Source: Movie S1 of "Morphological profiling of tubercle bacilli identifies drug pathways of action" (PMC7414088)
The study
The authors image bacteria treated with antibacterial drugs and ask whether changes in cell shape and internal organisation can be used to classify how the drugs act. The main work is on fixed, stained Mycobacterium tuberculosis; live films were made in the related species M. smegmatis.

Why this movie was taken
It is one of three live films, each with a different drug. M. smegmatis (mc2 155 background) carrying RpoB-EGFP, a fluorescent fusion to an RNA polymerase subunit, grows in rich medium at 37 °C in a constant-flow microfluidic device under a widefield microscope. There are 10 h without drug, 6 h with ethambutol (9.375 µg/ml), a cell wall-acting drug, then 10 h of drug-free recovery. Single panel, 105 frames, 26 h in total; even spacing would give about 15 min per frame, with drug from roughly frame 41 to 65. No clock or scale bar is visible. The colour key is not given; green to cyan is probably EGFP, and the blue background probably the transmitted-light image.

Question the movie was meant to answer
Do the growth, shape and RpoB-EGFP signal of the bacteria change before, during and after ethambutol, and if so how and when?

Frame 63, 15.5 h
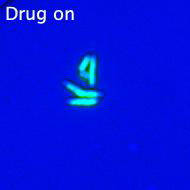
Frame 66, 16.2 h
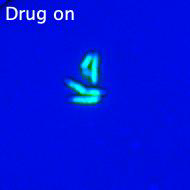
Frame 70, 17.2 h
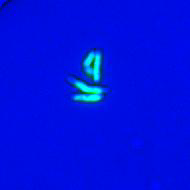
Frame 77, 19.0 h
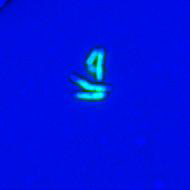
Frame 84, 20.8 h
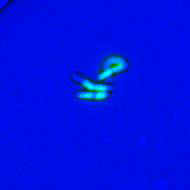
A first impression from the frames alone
Long polymerase-empty caps with a fairly sharp inner boundary could be separate or emptied compartments. Seen: RpoB-EGFP withdraws from the central-junction pole from about 15 h, the hinge cap lengthens later, and by 26 h polymerase fills less than half of a clearly outlined cell. The junction-side boundary is fairly abrupt and, apart from a brief return at 17.5-18 h, does not re-advance. Inference: nucleoid compaction is the simplest reading. A hidden polar septum cutting off an anucleate or leaky compartment, or membrane drawn back from the wall, would look the same. Known: RNA polymerase mostly tracks DNA, so a dim cap alone does not prove missing cytoplasm. My notes record similar caps in the rifampicin film, so this may be a general stress or late-chamber effect.

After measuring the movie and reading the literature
Polymerase withdraws toward the middle of one bacterium
In 1 of about 5 bacteria followed through ethambutol, the fluorescent RNA polymerase drew in, mainly from one end, until it filled a little under half of the visible cell; chromosome compaction is the likeliest but untested reason, and nothing in the film requires a hidden wall.

The explanation cannot be tested on this film: there is no DNA, membrane or free cytoplasm marker, and the one indirect test leans against simple compaction, because the core dims instead of brightening.

What is seen is this. In 1 of about 5 bacteria in the ethambutol film, RNA polymerase withdraws toward the middle while the cell outline stays visible. The EGFP body is about 35 px long through the drug period, steps down to 28.5-30 px at frames 67-70 (about 16.5 h) and reaches about 21 px by 26 h. The outline, read by eye, lengthens from about 42 to 49 px, so polymerase goes from filling about 80% of the cell to about 43%. Early saturation probably inflates the change by 2-3 px, and compression clips the tips. The junction end retreats clearly; the hinge end less certainly. Short dim tips were there before drug.

The boundary is not unusually sharp. Late edges are 6.4-7.6 px wide, against 4.7-5.5 px at the same cell's ends before retreat. The junction cap has a smooth weak shoulder with no gap, and at frames 71-73 signal re-enters as a graded ramp and leaves; registration slip is excluded, tilt is not. A continuously moving edge is unlike a fixed septum. Retraction or leakage in a dying cell is harder to exclude.

Counts elsewhere, by eye: under rifampicin, 1 of 4 cells has a long empty end (one end only), 2 of 4 have separated blobs and 1 has neither; this begins one to two hours after drug. Under moxifloxacin some tips are dim during drug, but polymerase later fills the cells. A generic late-chamber effect is therefore unlikely, though each film is one field. The ethambutol neighbour keeps its signal length to frame 97, then reads shorter after it bends.

The passages, Fig. 1 and movie captions examined do not report this; Figs 2-4 concern classification and the movie stills were not offered. The nearest paper opened shows reversible DNA condensation in stressed mycobacteria. Ethambutol, the polymerase reporter and the slow late course are what remain new, in one cell.

I put nucleoid compaction with bound polymerase at about 60%, retraction or leakage 20%, artefact 8%, septum 7%, other 5%. That DNA follows polymerase, and that ethambutol is the cause, are inferences. Many ethambutol-treated cells with a DNA stain and a free fluorophore would settle it.

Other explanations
1. Cytoplasm or membrane drawn back from the wall, or leakage and polymerase loss in a dying cell: about 20%. For: the cell dims, total signal falls, no visible recovery, outline persists; cytoplasmic condensation after membrane damage is known in E. coli for other antibiotics (PMC8055701). Against: retreat is slow (about 10 h) and weak cap signal remains. Untested: no membrane or free cytoplasm marker. This is the rival least excluded.
2. Sealed polar septum with an anucleate compartment: about 7%. For: septation does occur here under drug (an upper cell divides at about frames 49-53). Against: the junction edge keeps moving (about 7 px in frames 66-81), which a fixed septum would not do; no dip in the cap; signal re-enters at 71-73, if that is not tilt. Resolution could not show a septum directly.
3. Optical or display artefact as the whole effect: about 8%. For: saturation inflates early lengths, codec clips tips, tilt or defocus is possible. Against: the shortening far exceeds the estimated saturation bias, continues once unsaturated, a neighbour keeps its length in the same frames to 97, and outlines remain around the dim end.
4. Generic late-chamber effect or something else: about 5%. Against: moxifloxacin cells are filled at the same late times and the rifampicin change comes about 4 h earlier. Each is one field, so this is not decisive; general stress after certain drugs remains possible.

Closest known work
NEAREST: PMC6135046 (opened). Same: mycobacteria under stress condense DNA into a single clump, reversibly and in viable cells; shown in M. smegmatis with fusidic acid and starvation, and in M. tuberculosis with four drugs including rifampicin. Left as new here: a polymerase reporter, ethambutol, delayed slow course, one cell.
PMC4488752 (opened): E. coli nucleoid contraction then expansion with rifampicin; nucleoids avoid end caps.
PMC5296602 (opened): ethambutol blocks apical growth and disperses DivIVA in Corynebacterium; passages read do not describe nucleoid retreat.
PMC13340245 (opened): ethambutol sends the nucleoid protein NapM to the septum in M. smegmatis; bears on the septum rival.
PMC7647400 (opened): M. smegmatis shape and ParB foci with ethambutol, rifampicin and moxifloxacin; no polymerase caps in passages read.
PMC8055701 (opened): cytoplasmic condensation by membrane damage in E. coli; model for the retraction rival.
PMC11304721 (not opened; opening only): zafirlukast condenses DNA in M. abscessus.

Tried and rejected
Hinge-anchored lengths: rejected, the hinge estimate jumps by several pixels between frames, so retreat could not be split reliably between the two ends. Neighbour length at frame 89 (45 px): rejected as contamination by the passing cell pair. Edge fits at frames 71-73 were kept for the transient only; the hinge fit at frame 98 (36.5 px) is a failed fit. Misregistration as cause of the 71-73 return: rejected, shifts agree within 1 px. Signal conservation: undecided, saturated early and falling later; the fall counts against simple compaction. Transmitted-light brightness of caps: unusable (mixed with fluorescence, halo and block compression). Earlier draft said 'both ends' and gave compaction 75%; both were lowered after this check.

